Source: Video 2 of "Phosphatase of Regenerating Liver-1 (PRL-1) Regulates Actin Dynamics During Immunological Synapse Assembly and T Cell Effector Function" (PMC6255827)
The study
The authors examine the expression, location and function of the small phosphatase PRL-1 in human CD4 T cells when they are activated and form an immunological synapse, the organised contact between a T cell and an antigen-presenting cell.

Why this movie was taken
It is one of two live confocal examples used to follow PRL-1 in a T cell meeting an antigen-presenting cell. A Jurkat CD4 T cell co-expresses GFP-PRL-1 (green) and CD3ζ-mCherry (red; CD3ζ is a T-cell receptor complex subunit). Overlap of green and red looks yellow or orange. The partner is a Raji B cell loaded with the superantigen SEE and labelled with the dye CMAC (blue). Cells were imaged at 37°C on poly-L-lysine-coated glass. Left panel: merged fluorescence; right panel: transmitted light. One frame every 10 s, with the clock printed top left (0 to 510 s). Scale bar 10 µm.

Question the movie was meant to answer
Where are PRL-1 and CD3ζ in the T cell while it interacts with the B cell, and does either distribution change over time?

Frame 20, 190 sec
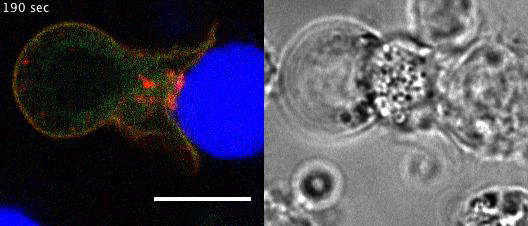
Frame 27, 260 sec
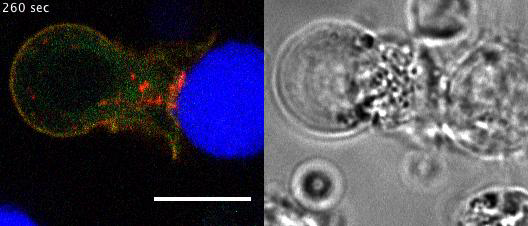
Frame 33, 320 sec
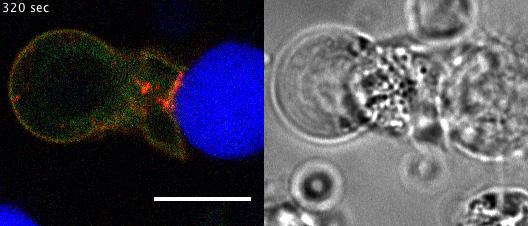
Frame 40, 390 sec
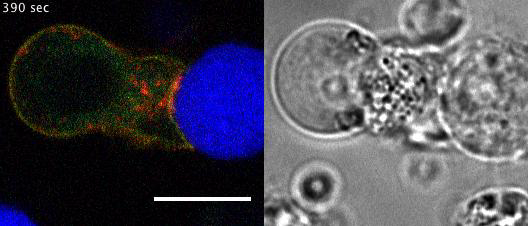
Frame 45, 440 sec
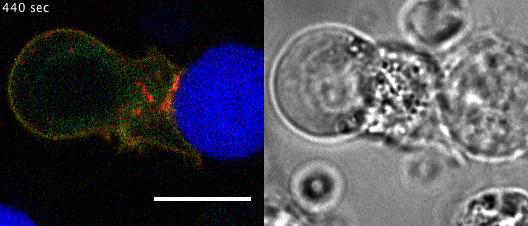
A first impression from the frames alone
A CD3ζ carrier seems to approach, park at the edge of the synapse for over a minute, and then merge into a PRL-1-rich patch. Seen: CD3ζ puncta in the neck lie progressively closer to one end of the contact band at 210-280 s. A focus abuts that end from about 290 to 370 s, becomes an oblique streak at 390 s, and a broader mixed CD3ζ/PRL-1 patch occupies the same place at 420-450 s. PRL-1 at the contact recovers over the same period. Inference: a receptor endosome may dock at one preferred site, dwell, and flatten into the membrane, possibly with PRL-1 arriving there too. This would challenge the notes' reading that PRL-1 returns independently of vesicle traffic. Fusion itself is not resolved, and 10 s sampling cannot prove it is one object.

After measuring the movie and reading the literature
A receptor vesicle waits at the immune synapse
In one T cell touching a B cell, one bright internal package of T-cell-receptor subunit moves up to the contact, stays within about a micrometre of it for roughly two minutes, then stops being separable from it; this fits ordinary receptor delivery, but fusion was not tested.

T cells carry internal stores of receptor to the contact with a partner cell and return them to the membrane there. The first reader thought one such carrier approached, parked and merged, perhaps with PRL-1. Fusion itself cannot be tested here: there is no surface reporter, one optical plane and one frame per 10 s. The finding is one sequence in one cell.

What is seen is real. A CD3ζ focus lies about 1.6 µm behind the contact at 230-250 s and reaches 0.1-0.4 µm at 310-360 s. From 270 to 400 s no other spot competes closely for the track. Before that its identity is uncertain, because it passes through a streak and one automatic track went elsewhere. It was not simply parked: it lay 0.8 µm away again at 380-390 s, and disappeared as a separate maximum at 410 s.

Where did it go? The focus spot fell by a third in one frame. CD3ζ in a disc around the vertex had risen from 31.9k to 40.4k when the focus arrived, yet did not fall when it vanished (37.8k to 38.9k), though the focus excess was 3.6-5.1k. That favours cargo entering the contact, or a carrier lying flush against it. Three measurements speak against certainty. The gain at the adjacent membrane is within error. Slow changes in the disc are as large as the effect, and its signal falls after 450 s. A second focus at mid-contact disappeared at 280-290 s and its local signal did fall. So 1 of 2 lost foci fits delivery. A third punctum stayed distinct and bright to the end, which excludes bleaching as the cause.

PRL-1 does not visibly come with this focus: green there is 42 against 70 at the membrane, and the membrane rise is small, begins earlier and is transient. PRL-1 also rises in the upper contact at overlapping times. How PRL-1 returns remains open, and the paper itself shows a different CD3ζ vesicle in TIRF that does gain PRL-1. The second focus also counts against one preferred site.

The source paper says PRL-1 is delivered with endosomal CD3ζ, citing this movie, but reports no such track in the text or Fig. 4. Supplementary Fig. 4a uses two frames of this movie; only its legend could be read. No opened movie repeats the sequence, and only Video 1 is a comparable conjugate. Fusion of single TCRζ vesicles in Jurkat cells is already published. What remains is a possible slow, reversible hold before delivery, from a single example.

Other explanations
(a) Intact carrier lies flush against the membrane below resolution: about 30%. For: disc signal kept at the loss; contact is thicker at the vertex at frames 42-46. Against: at frames 32-36 the focus was 0.1-0.3 µm away and still a separate maximum.
(b) It splits, moves along the contact or leaves the optical section: about 18%. For: retreat; two maxima at frame 35; single plane; later fall in the disc; the mid-contact focus did lose its local signal. Against: no fall at the moment of loss.
(c) Membrane fold or lamella edge seen end-on: about 4%. For: it sits at the vertex with the lower lobe. Against: a fold should carry membrane-like PRL-1; the focus does not.
(d) Inward traffic, CD3ζ being internalised: about 3%. Fits the retreat only.
(e) Noise or display artefact: very unlikely, 15 consecutive frames.

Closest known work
Nearest: PMC6763463 (passages opened): individual TCRζ-GFP vesicles fusing with the membrane of live activated Jurkat cells, TIRF, 200 ms intervals, 80% of fusion events Rab11a-positive. Same cargo, cell line and destination, with fusion actually assessed; coated glass rather than a B cell, and no dwell time in the passages read. Left as new here: only a possible two-minute hold and retreat at a live T-B contact, n=1.
PMC6616304 (passages opened): review; polarised TCR recycling with SNARE-mediated fusion.
PMC4838898 (passages opened): CD3ζ-mCherry vesicles tracked by TIRF, entering and leaving the plane.
PMC5913236 (passages opened): radial TCRζ vesicle movement; TCRζ-mCherry at and just behind the synapse in SEE-Raji conjugates.
PMC3804939 (not in the open collection): known only from citations.

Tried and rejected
Greedy linking from frame 24 failed at 27; restarting at 27 succeeded, so identity before 260 s is not proven. The B-cell dye edge was rejected as reference because its fitted radius shrinks from 56 to 48 px (dye fading inferred); a PRL-1 ridge was used. Loss-equals-gain at the adjacent membrane spot: inconclusive. Disc balance: favourable at the loss, but slow drift is equally large; the mid-contact focus failed the same test. The one-step drop is in the lowest 2% of local steps, but those include other puncta moving, so it is not a specific fusion test. PRL-1 co-arrival: not supported. My first wording 'PRL-1-poor like the second punctum' is withdrawn: that punctum reads 43-67 green against 38-49 around it in most frames, so it may hold some PRL-1. TIRF pixel persistence: uninformative. Video 1 puncta distances: not linked into tracks.

